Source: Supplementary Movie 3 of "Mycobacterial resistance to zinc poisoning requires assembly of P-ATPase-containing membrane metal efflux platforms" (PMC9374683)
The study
The authors ask how mycobacteria, including the tuberculosis bacillus Mycobacterium tuberculosis, resist toxic amounts of zinc. They study the metal pump CtpC and a small protein encoded next to it, PacL1, using mutants, zinc sensitivity tests, biochemistry and fluorescence microscopy, partly in the fast-growing relative Mycobacterium smegmatis.

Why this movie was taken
In other bacteria, flotillins are scaffold proteins of the membrane. Rv1488 is the only homolog of the flotillin FloT found in M. tuberculosis, and the authors filmed it to compare it with PacL1 and CtpC. Live M. smegmatis cells express Rv1488 fused to the fluorescent protein mVenus (shown in yellow) from the zinc-inducible promoter PpacL1, in complete 7H9 medium; the caption mentions no added zinc and does not say which M. smegmatis strain was used. Single panel, wide-field epifluorescence, 100x objective; 13 frames, one every 10 s (about 2 min in all), 500 ms exposure. No clock or scale bar is printed.

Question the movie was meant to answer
Where in the living cell is Rv1488, and does its distribution change over time?

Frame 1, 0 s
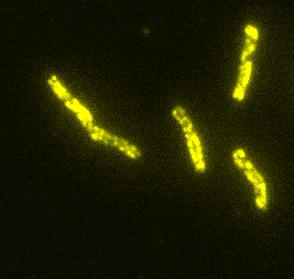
Four rods or short chains of live M. smegmatis are making Rv1488-mVenus, so PpacL1 is active without any reported zinc addition, probably through basal activity or the trace zinc in 7H9. Rv1488 belongs to the flotillin family. In Bacillus, FloT sits on the inner face of the plasma membrane, oligomerises through its SPFH domain (PMC4312047), and forms small assemblies that move within the membrane and influence its organisation and fluidity. CtpC is a P-type ATPase thought to export zinc, and PacL1 is the small protein encoded beside it. Filming Rv1488 provides a reference for whether those two behave like proteins of flotillin-type membrane domains.

At this moment Rv1488 is uneven on two scales. Patches stud the whole cell length, including the poles, with dimmer gaps between them. More broadly, one end of the central cell, about a third of its length, holds no more than two-thirds of the signal of the rest; the upper cell has a fuller half that begins at a step near mid-length; and one arm of the kinked rod is paler. In the pale third of the central cell, the protein traces the cell edge and small loops around a darker interior, as expected for clusters at the membrane rather than free cytosolic protein. Elsewhere the patches merge, because wide-field imaging superimposes upper and lower membrane and the brightest areas are saturated. The kinked rod, whose signal is pinched at the bend, is probably sister cells still joined after division. Whether the patches move or stay anchored cannot be told from one frame.

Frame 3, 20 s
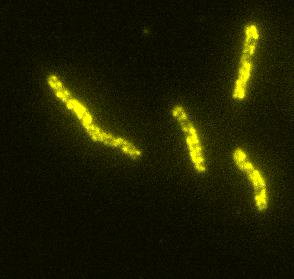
Rv1488 patches are mobile: within 10 s the fine pattern has been redrawn in all four cells or chains, while the cells themselves keep their place and outline. In the pale third of the central cell, the loops seen at the start are gone by 10 s; at 20 s protein sits at the pole, with a dim band below it. The long bright stretch near one end of the kinked chain has split into separate patches, and a gap crosses the lower curved cell below its bend. The loops were therefore passing arrangements of patches, not fixed structures. The coarse distribution has hardly changed, however: the pale third is still pale, and the upper cell's fuller half still begins at about the same place near mid-length.

Lateral drift of membrane-bound assemblies is the likeliest cause. At the diffusion rate measured for FloT in Bacillus (PMC4928834), an assembly would wander roughly 0.3 µm in 10 s, enough to redraw neighbouring patches but far too little to mix a whole cell. Exchange of subunits between patches could contribute. New synthesis is too slow, and a focus shift alone would not readily rearrange patches along the cells. Mixing is therefore probably local, or a septum separates the unequal parts. Patches cannot be tracked individually at 10 s spacing.

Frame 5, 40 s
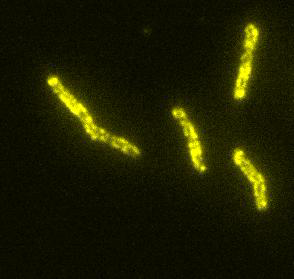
The Rv1488 patches keep reshuffling along the membrane with no common direction, while the broad distribution in most cells holds. In the central cell the pole brightens by 30 s above a still patchy neck. By 40 s patches reach further into the pale stretch, leaving a short dim gap below the pole. The gain is modest: the pale third goes from about 0.6 of the signal of the rest at 20 s to under 0.8 at 40 s. Some protein has probably moved in, so a septum there need not be closed, but bulk mixing along the cell is not seen. In the upper cell the dim zone just above mid-length remains, and the step to the fuller half is sharper than before.

In the lower curved cell, the gap near the bend has closed by 30 s, and at 40 s Rv1488 lines both sides of a darker core there, again fitting a membrane location. Poles change too: the kinked chain gains a compact polar patch, while one pole of the upper cell goes from a filled spot to a ring. Poles therefore seem to be places patches visit or linger, rather than fixed anchors. Drifting assemblies remain likeliest, though subunit exchange is not excluded.

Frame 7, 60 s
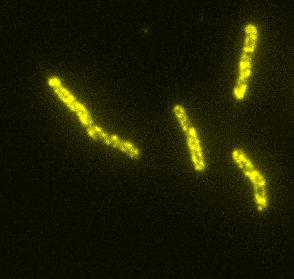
Rv1488 patches keep redistributing without settling, but some differences along the cells outlast the shuffling. In the central cell, a small ring at the pole persists through 50 s. By 60 s it has given way to a more even, paler polar stretch that meets the brighter remainder at a fairly abrupt step, about a third of the way along and close to where the pale stretch ended at 10 to 30 s. A septum or another local barrier is possible, though slow exchange with a chance grouping of patches would look similar.

The kinked chain keeps a bright patch at one pole from 30 s onward, so patches can linger there for about 30 s, and its shorter arm still holds only about three-quarters of the longer arm's signal, as expected if joined sisters hold different amounts of protein. In the upper cell, Rv1488 forms a crosswise band above a dim gap at 60 s. The band is new, but the dim zone has sat just above mid-length since the start, with the fuller half beyond it, so that boundary looks fixed. The lower curved cell reopens a gap below its bend. Fast local rearrangement with slower exchange along the cell would probably explain both the shuffling and the lasting differences.

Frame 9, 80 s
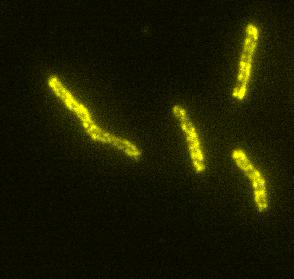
Rv1488 goes on rearranging within the membrane, while the central cell's coarse boundary stays close to its 60 s position. At 70 s the protein forms a cap at the pole above a pale stretch. By 80 s a few patches lie in that stretch, leaving a short dim gap beneath a weaker polar patch, but this end still holds only about 0.7 of the signal of the rest. These frames neither confirm nor exclude a septum there; slow exchange along the cell could be enough. In the upper cell, protein bridges the mid-length step almost completely at 70 s, yet by 80 s the step is back at the same place. Patches can thus lie over that site without erasing it, which favours a local feature over chance.

In the kinked chain the shorter arm stays dimmer, as small separate spots at 70 s and a paler stretch with brighter edges near its tip at 80 s. A lasting difference between joined sisters still fits; the arm looks no wider than its partner, so defocus is an unlikely cause. The chain's bright polar patch splits by 70 s, but the pole stays bright, so its protein mostly regrouped there. The lower curved cell's gap, seen at 60 s, has closed by 80 s.

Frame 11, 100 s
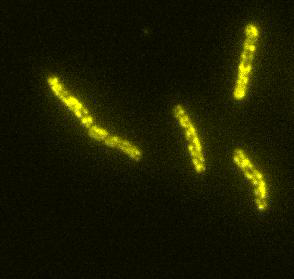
Rv1488 stays mobile in the membrane through 100 s, and the central cell is now at its most even so far. At 90 s its pole is still a pale patch set off by a narrow gap. By 100 s patches run almost continuously into that end, the step a third of the way along is nearly gone, and only the tip stays clearly weaker. This favours slow mixing or an incomplete barrier over a closed septum, although one frame cannot show that the evenness will last. The upper cell, by contrast, keeps its step near mid-length.

Poles do not change together. The upper cell's lower pole goes from separate spots to a filled cap with little change in its share of the signal, so patches have mainly regrouped. The lower curved cell's upper pole, bright at 80 and 90 s, has paled by 100 s as Rv1488 lines both flanks of a darker core below it. Loss from one pole while others hold is hard to explain by bleaching or a shared focus shift.

In the kinked chain, the narrow dim gap at the bend is at its clearest at 100 s. Dips at the same place were present at 0, 60 and 70 s, and the outline is pinched there, so this is probably the junction between sisters rather than a passing gap between patches.

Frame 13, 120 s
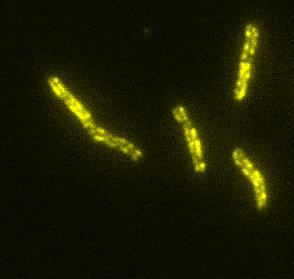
Rv1488 is still redistributing at the end of the movie, and the central cell's near-even filling at 100 s was brief. By 110 s a narrow neck of signal separates the pole from the bright remainder, and by 120 s Rv1488 forms a polar ring above a dim neck. A poorly filled zone keeps returning near this pole, so some local membrane or wall feature may disfavour patches there or slow their passage, although chance grouping is still possible.

The upper cell, fairly continuous at 110 s, shows separate spots in one half and a sharp step to a filled half at 120 s. That step lies at the same place near mid-length as in nearly every earlier frame, so a fixed feature, perhaps a forming or complete septum, is more likely than chance; without a membrane or septum marker it cannot be identified. In the kinked chain the signal stays pinched at the bend, as expected at a junction between sisters, and Rv1488 lines both edges of the still paler shorter arm.

Over two minutes, then, Rv1488 behaves as dynamic membrane-associated patches with no fixed address at the fine scale, laid over a coarse distribution that largely persists in three of the four cells or chains. This is consistent with slowly diffusing flotillin-like assemblies. Whether PacL1 or CtpC shares them cannot be judged here.

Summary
M. smegmatis carries Rv1488-mVenus as patches that appear to lie at the membrane and keep rearranging while the cells stay in place. In Bacillus, the related FloT forms membrane assemblies that move laterally, and the same process probably operates here.

At 0 s, patches stud the whole length of all four cells or chains, with loops around a darker interior in the central cell. By 10–20 s those loops are gone and the fine pattern has been redrawn everywhere. Through 40–60 s, gaps close and reopen, and protein builds up or thins at the poles. The coarse distribution is much steadier: the upper cell keeps a step near mid-length, the central cell a paler third, and the kinked chain a paler arm beyond a pinch at its bend, all still present at 120 s. The signal falls by about a fifth in every cell, probably from bleaching, but the rearrangements are local and differ between cells. Lateral drift is the likeliest cause, and subunit exchange may contribute.

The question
The movie answers the question in part. Rv1488 is patchy along the whole cell, poles included. Dim cores flanked by signal (0, 40, 100 and 120 s), and two weak flanking maxima across the cell width in three of the four time-averaged cells or chains, point to the membrane. Wide-field imaging without a membrane marker cannot prove this or exclude some cytosolic protein.

Its distribution changes over time on the fine scale: the patch pattern is almost unrelated from one 10 s frame to the next. On the coarse scale it mostly does not: the profile along the cell is largely kept over two minutes in all but the lower curved cell. Both fit slow diffusion. At FloT's rate in Bacillus (PMC4928834) an assembly would wander about 0.3 µm in 10 s but under 1 µm along the cell in two minutes. The steps are too coarse to track patches or measure their speed here. In the companion movies, PacL1 with CtpC forms sparser, separate foci and CtpC-mVenus is patchy; none shows Rv1488 together with them. Later work describes Rv1488 clusters as independent of PacL platforms (PMC13043812).

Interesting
First, the upper cell's step recurs at one place near mid-length in 12 of 13 frames, and a weaker boundary recurs a third of the way along the central cell. A septum, or a membrane or wall feature, could hinder patches there; slow diffusion alone could also preserve broad differences, though less easily a sharp edge. Confidence is moderate that the upper boundary is fixed and low for its cause. Faster imaging with membrane and septum markers would test it.

Second, the shorter arm of the kinked chain holds about 0.7 of the other arm's signal throughout. Joined sisters probably hold different amounts of protein; both arms look equally wide, so defocus is an unlikely cause. Confidence is moderate for the difference and low for its origin. A constitutive second reporter and bleaching of one arm would test unequal content and exchange.

Third, Rv1488 shows no consistent polar or subpolar preference across cells, although mycobacteria grow at their poles and, in other work, M. smegmatis has a membrane domain enriched in subpolar regions (PMC10127668). Rv1488 may therefore mark different membrane regions. Confidence is moderate for the pattern and low for the meaning, as expression level could matter. Co-imaging with GlfT2 and Wag31 at native expression would test it.

